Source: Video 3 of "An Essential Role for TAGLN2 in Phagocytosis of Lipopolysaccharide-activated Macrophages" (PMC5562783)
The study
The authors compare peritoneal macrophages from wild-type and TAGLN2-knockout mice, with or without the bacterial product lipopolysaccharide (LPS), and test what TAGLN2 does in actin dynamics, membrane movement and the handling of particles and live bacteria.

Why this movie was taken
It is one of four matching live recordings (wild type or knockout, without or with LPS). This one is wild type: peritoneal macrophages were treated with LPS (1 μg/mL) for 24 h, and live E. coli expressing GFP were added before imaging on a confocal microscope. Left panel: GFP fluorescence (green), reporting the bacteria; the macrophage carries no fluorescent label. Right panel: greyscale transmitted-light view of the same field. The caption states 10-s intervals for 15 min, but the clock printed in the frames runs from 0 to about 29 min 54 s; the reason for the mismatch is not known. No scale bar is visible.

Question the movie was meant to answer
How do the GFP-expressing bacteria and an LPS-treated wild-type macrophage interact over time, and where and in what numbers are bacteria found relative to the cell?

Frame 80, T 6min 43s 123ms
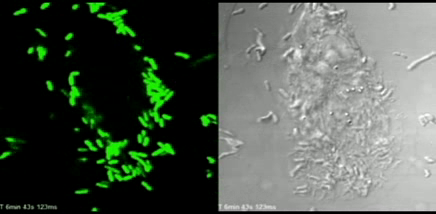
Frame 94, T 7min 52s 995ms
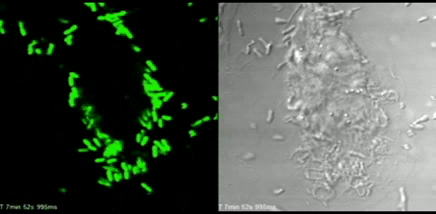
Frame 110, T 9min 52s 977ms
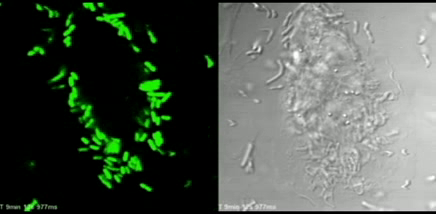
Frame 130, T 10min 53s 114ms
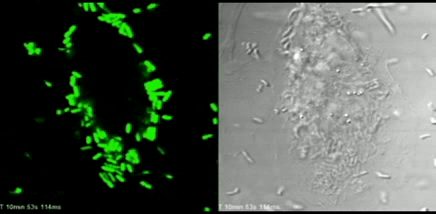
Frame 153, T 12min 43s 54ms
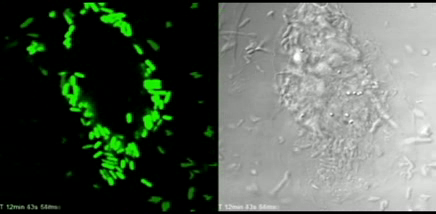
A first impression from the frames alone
A multi-rod cluster is carried inward as a unit past bacteria that do not move. Seen: the splayed cluster (frames 52-82) becomes parallel (92-110), then moves up and inward by roughly two to three rod lengths by frame 164 and merges with the lower dense flank. The lone rod travels a similar or longer path. A rod present near the outer dense flank since about frame 21 stays at nearly the same spot through the movie, changing angle, while the cluster arrives beside it. The notes give interval steps but not this cumulative distance. Inference: there are two mechanical classes, rods stuck to the substrate and rods coupled to moving cell membrane or actin. Retrograde flow or edge retraction would do this; shared movement argues against independent gliding.

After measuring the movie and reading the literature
Macrophage edge carries a bacterial cluster inward
In one macrophage, a small group of E. coli at the lower right edge moved inward by about two bacterial lengths and packed side by side while the cell's edge beside it withdrew, yet two nearby bacteria hardly moved, one of them although the cell texture around it also faded.

The first reader saw a real event, counted here once: one cluster and one lone rod move, and two rods do not, in one macrophage. The cluster, about four or five E. coli, collects by frame 36 and lies splayed until frame 82. It then turns parallel and travels up and inward, from (165,148) at frame 68 to (149,126) at frame 140: about 27 pixels, or 2.2 rod lengths in six minutes. It remains one traceable body until it meets other rods at frames 112-118, so it was moved and not replaced. It is not a rigid unit: rods re-align and one faint rod is left behind. The lone rod covers about 3.4 rod lengths. The outer rod shifts about two pixels and the bottom rod four, which excludes stage drift.

The cause is only partly settled. No actin label, bead, inhibitor or bacteria-only control was recorded. A test of whether rods generally move where the cell edge withdraws came out null: 18 rods, Spearman -0.25, p=0.32, and null in the other movies. The bottom rod stayed although the cell texture outside it faded by nearly half, so withdrawal alone does not carry every rod.

For the cluster itself, withdrawal is seen. With fluorescent pixels masked, texture just outside it falls from 14.1 to 3.3, and an adjacent box falls to the level of bare glass, while the cell interior keeps its texture. Kymographs and enlarged views agree. Part of that fall may be a ruffle collapsing. I hold edge withdrawal as the likely carrier of this cluster, about 70%; retrograde actin flow is the main rival and may better explain the lone rod. A difference in attachment between rods remains possible, but the bottom and left-behind rods move inward later, so two fixed classes are not shown.

Motion is biased inward in this movie (22 inward, 0 outward, 46 nearly still, 5 tangential of 73 track fragments), in Video 1 (10 against 1) and in Video 4, the knockout (13 against 3); Video 2 had too few. With one field each, nothing follows about TAGLN2 or LPS.

The paper prints the packed endpoint in Fig 2d as phagocytosis and a ruffle-held clump in Fig 2e. Fig 4b measures margin retraction without bacteria, at a speed similar to the cluster's, using an assumed scale. Macrophage edges engaging E. coli and inward carriage of bound particles are known. What is left is a single example of rods packing side by side as a margin withdraws; uptake cannot be judged from one focal plane.

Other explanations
1) Retrograde actin flow on the membrane as main driver (about 20%, and possibly the better account of the lone rod, which travels into the cell footprint): for, direction, mean speed about 2 um/min against 1-5 um/min quoted in a check, and the missing field-wide link to withdrawal; against, the margin by the cluster leaves at the same time. 2) Two classes, substrate-stuck versus cell-coupled (not exclusive of the above; about 40% for a real difference in coupling): for, the bottom rod and the thin left-behind rod stay while nearby texture fades; against, both move inward later and 5-min displacements give no sign of two groups (3.2/5.4/11 px at 10th/50th/90th percentiles; no formal bimodality test). 3) Swimming or gliding (under 3%): swimmers cross in one or two frames; the bias is inward. 4) Replacement by new rods (under 3%): continuous component and trace. 5) Stage drift or focus (under 3%): stationary rods in the same frames; focus could affect texture but not the GFP path.

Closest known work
Nearest opened: PMC3791455: live DIC of macrophages and surface-bound E. coli; lamellipodia lift bacteria off, and retracting lamellipodia leave filopodia-like contacts. Differs: fimbriated bacteria on mannosylated glass, and no inward movement through filopodia contacts; it cites earlier work in which filopodia pull targets inward (not opened). Opened: PMC2518865: virus particles move inward on filopodia and retraction fibres at 2.2 um/min with measured actin retrograde flow; differs in cargo and cell. PMC6750930 (abstract only): mouse peritoneal macrophages leave membrane fragments as lamellipodia retract; no bacteria. Left as new: only a bacterial cluster packing side by side while the adjacent macrophage margin withdraws, in one cell.

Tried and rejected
Dropped after the check: my earlier statement that the stationary rod sits at an edge that does not withdraw. Texture outside the outer rod varies between 7.4 and 4.2 without a clear step, and the bottom rod's surroundings do fade. Field-wide correlation of displacement with texture loss: null in all windows tested. Automatic tracks fragment clusters and, in a check, included clock digits; a check restricts the rows to leave them out. Mean-shift series for the lone rod and late outer rod jumped to neighbours. DIC registration failed in several windows. First script failed on a missing module.

